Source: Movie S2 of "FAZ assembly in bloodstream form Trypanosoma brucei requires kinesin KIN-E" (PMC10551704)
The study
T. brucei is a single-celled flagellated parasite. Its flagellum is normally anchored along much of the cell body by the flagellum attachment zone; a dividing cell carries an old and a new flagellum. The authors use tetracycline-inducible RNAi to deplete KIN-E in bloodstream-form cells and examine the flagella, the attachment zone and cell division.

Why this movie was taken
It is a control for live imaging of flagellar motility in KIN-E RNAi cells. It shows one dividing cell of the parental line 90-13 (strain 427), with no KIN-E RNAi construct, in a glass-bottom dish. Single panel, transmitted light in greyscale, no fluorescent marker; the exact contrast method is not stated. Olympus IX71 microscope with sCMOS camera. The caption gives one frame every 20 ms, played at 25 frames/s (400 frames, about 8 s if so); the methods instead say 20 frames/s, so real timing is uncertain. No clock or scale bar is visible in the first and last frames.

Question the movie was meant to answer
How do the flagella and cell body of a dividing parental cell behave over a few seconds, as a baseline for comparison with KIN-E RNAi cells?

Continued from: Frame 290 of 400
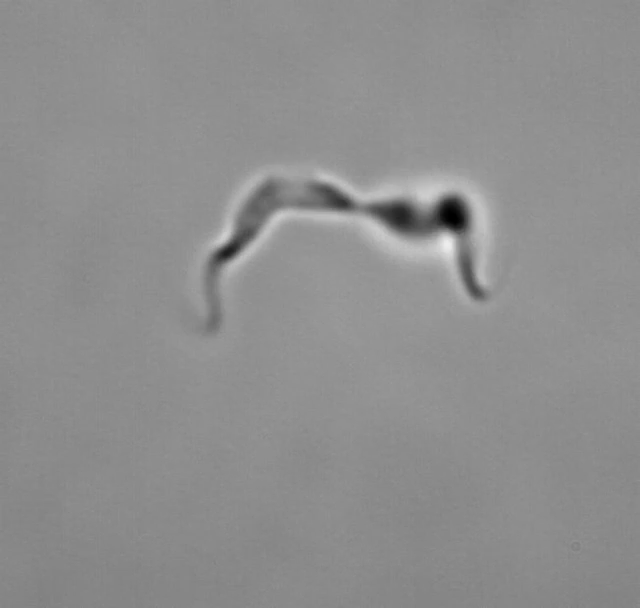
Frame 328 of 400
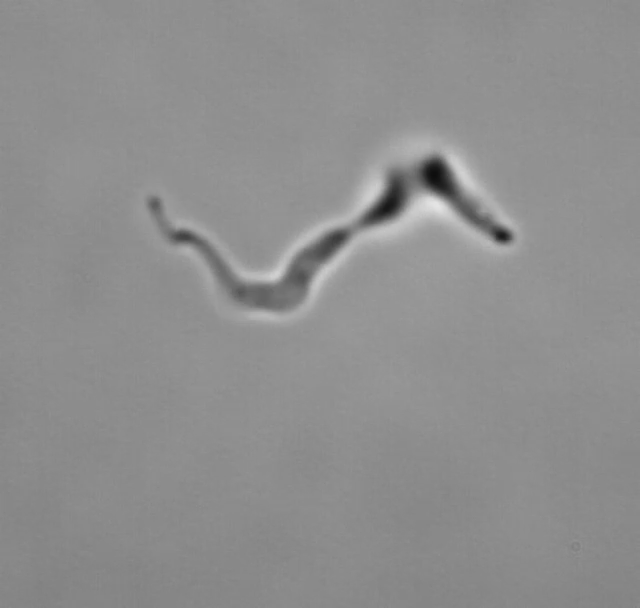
Both axonemes keep beating, but the daughters have swapped rhythms. The sister I called less regular regains nearly the same multi-bend wave after 13 frames, close to its partner's earlier cycle, so irregularity is not a fixed trait of that half. Its bends still start near the bridge and run out to the tip. Its partner instead slows: until about frame 313 a single bend seems to creep along the body while the anterior stays foreshortened, with a short filament in focus beyond it that is probably the free flagellar tip. It then unfolds into a long, tapering anterior, the next bend reaches the tip region in about 10 frames, and the body folds steeply again. Foreshortening probably exaggerates the slow phase.

The sister's body then pales and opens into two strands around a wide gap, joined at both ends, before becoming solid again. Neither strand has the body's normal thickness, favouring the margins of a tilted, defocused body over a flagellum lifting away, though brief local separation remains possible.

The halves go from arching together to opposite bends beyond the bridge, which stays narrow and continuous.

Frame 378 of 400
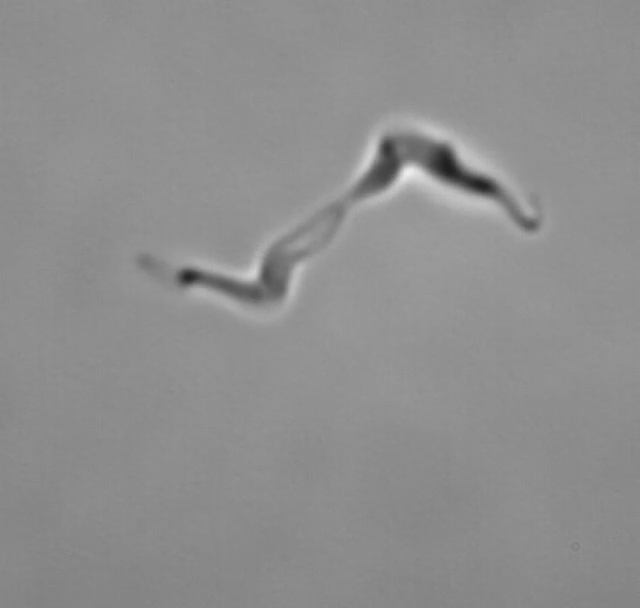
Both axonemes keep beating, and the daughters fall into a shared rhythm. From about frame 342 to 375 each half repeats every 12 to 13 frames with a nearly constant offset from the other. At frames 345 and 370, two rounds apart, the whole pair takes almost the same pose, down to the sister's dark fold and its partner's squared corner. Before that, near frames 336 and 358, a dark, tilted bend appears in both halves, but the match is looser. This tempers my claim that their phase keeps drifting, though coupling through the bridge and chance matching of similar rates are both possible. In both halves the bends arise beyond the bridge and travel to the free tip, so the base-to-tip beat continues.

The sister's double outline returns three times in the body next to the bridge, and the same segment is solid and full-width between appearances. That favours body margins seen out of focus as the segment lifts or rolls. Brief local flagellar separation is not excluded, but none persists.

By frame 378 the match is looser. The bridge stays narrow and continuous, with no visible progress toward abscission.

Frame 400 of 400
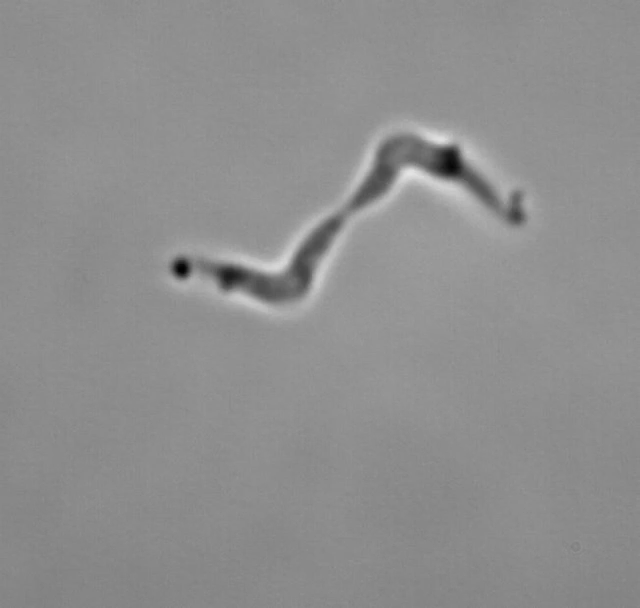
Both axonemes now beat in near step, and the pair passes through two matching rounds of about 11 frames, slightly shorter than most earlier ones. In each round a dark, tilted bend forms in both bodies, shifts away from the bridge and reaches the narrowing anterior, again fitting base-to-tip waves. The partner's free tip swings from a hook to nearly straight and back, while the sister's anterior foreshortens to a dark spot, probably a segment pointing along the line of sight.

Midway through each round, both bodies beside the bridge pale into double outlines between the two end-on bends, so the middle of the pair probably leaves the focal plane as a unit. This strongly favours defocused body margins over flagellar separation. It also revises my loosening match at frame 378: the shared rhythm persisted, perhaps through mechanical coupling.

The bridge ends narrow and continuous. Over this clip, the parental baseline is vigorous beating without lasting flagellar detachment or visible abscission.

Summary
This dividing trypanosome behaves as two flagellum-driven daughters joined through their probable posterior ends by a narrow cytokinetic bridge. In each daughter, dynein-driven axonemal bending probably reaches the microtubule corset through the attachment zone, so the whole half bends and rolls. Both halves beat vigorously from frame 1 to 400 (about 8 s by the caption, 20 s by the methods). Bends arise beyond a nearly straight stretch beside the bridge and run toward the free tips. This is clear in both halves from about frame 100; before that it is clear in one, while the other is too often tilted end-on.

The daughters shared a 15 to 16 frame rhythm at a nearly fixed phase from about frame 100 to 180. They then separated, one repeating every 12 to 14 frames while its sister slowed to about 20, and later swapped, the sister quickening as its partner slowed. They matched again at 12 to 13 frames (about 342 to 375), ending with rounds of about 11. The bridge axis turned by nearly half a circle, but the bridge moved only about a third of one daughter's length. It stayed nearly straight and kept its width, without visible abscission.

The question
The movie answers partly. It clearly shows the baseline for whole-cell behaviour: both halves bend strongly, their slender anteriors hook and straighten, and the bridge stays intact (frames 1, 109, 167, 281 and 400). No flagellum stays visibly detached. Transient double outlines (for example frames 83–89, 240, 363 and 395) close at both ends and are most likely body margins out of focus, though brief local separation cannot be excluded. In the study's Movie S4, a dividing KIN-E RNAi cell, thin flagella swing free of the bodies; nothing like that occurs here.

The attached flagella are not resolved along the bodies, old and new cannot be told apart, and uncertain timing prevents a beat frequency in hertz. This is one late-dividing cell, so it shows neither normal variation nor, alone, any effect of KIN-E.

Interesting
1. Both daughters apparently sustain base-to-tip waves, whereas forward-swimming trypanosomes use tip-to-base waves. In other work continuous base-to-tip beating was sustained only under mechanical resistance (PMC3499580); here the opposed twin might supply it, each pushing toward the other. Outward travel from frame to frame is clear, but confidence in the true direction is moderate: at 20 frames/s an 18 Hz tip-to-base beat would alias into similar slow outward waves. Kilohertz imaging of labelled axonemes in joined and just-separated daughters would test both.

2. The daughters twice held a common rhythm (about frames 100–180 and 342–375) and lost it between. The bridge or surrounding fluid might couple them mechanically, or similar rates might match by chance. Confidence is high for the matches, low for coupling. Long recordings of phase before and after bridge cutting, compared with unconnected cells held nearby, could separate these.

3. The bridge and the body beside it stay within about 20° of straight while both bodies bend by 100° or more, so it resists beating as a stiff link and does not visibly thin. Bends may simply begin where each flagellum starts, or the bridge's microtubules may stiffen it. Confidence is high for straightness, low for cause. Labelling flagellar bases and bridge microtubules, with and without acute motility inhibition, would test this.

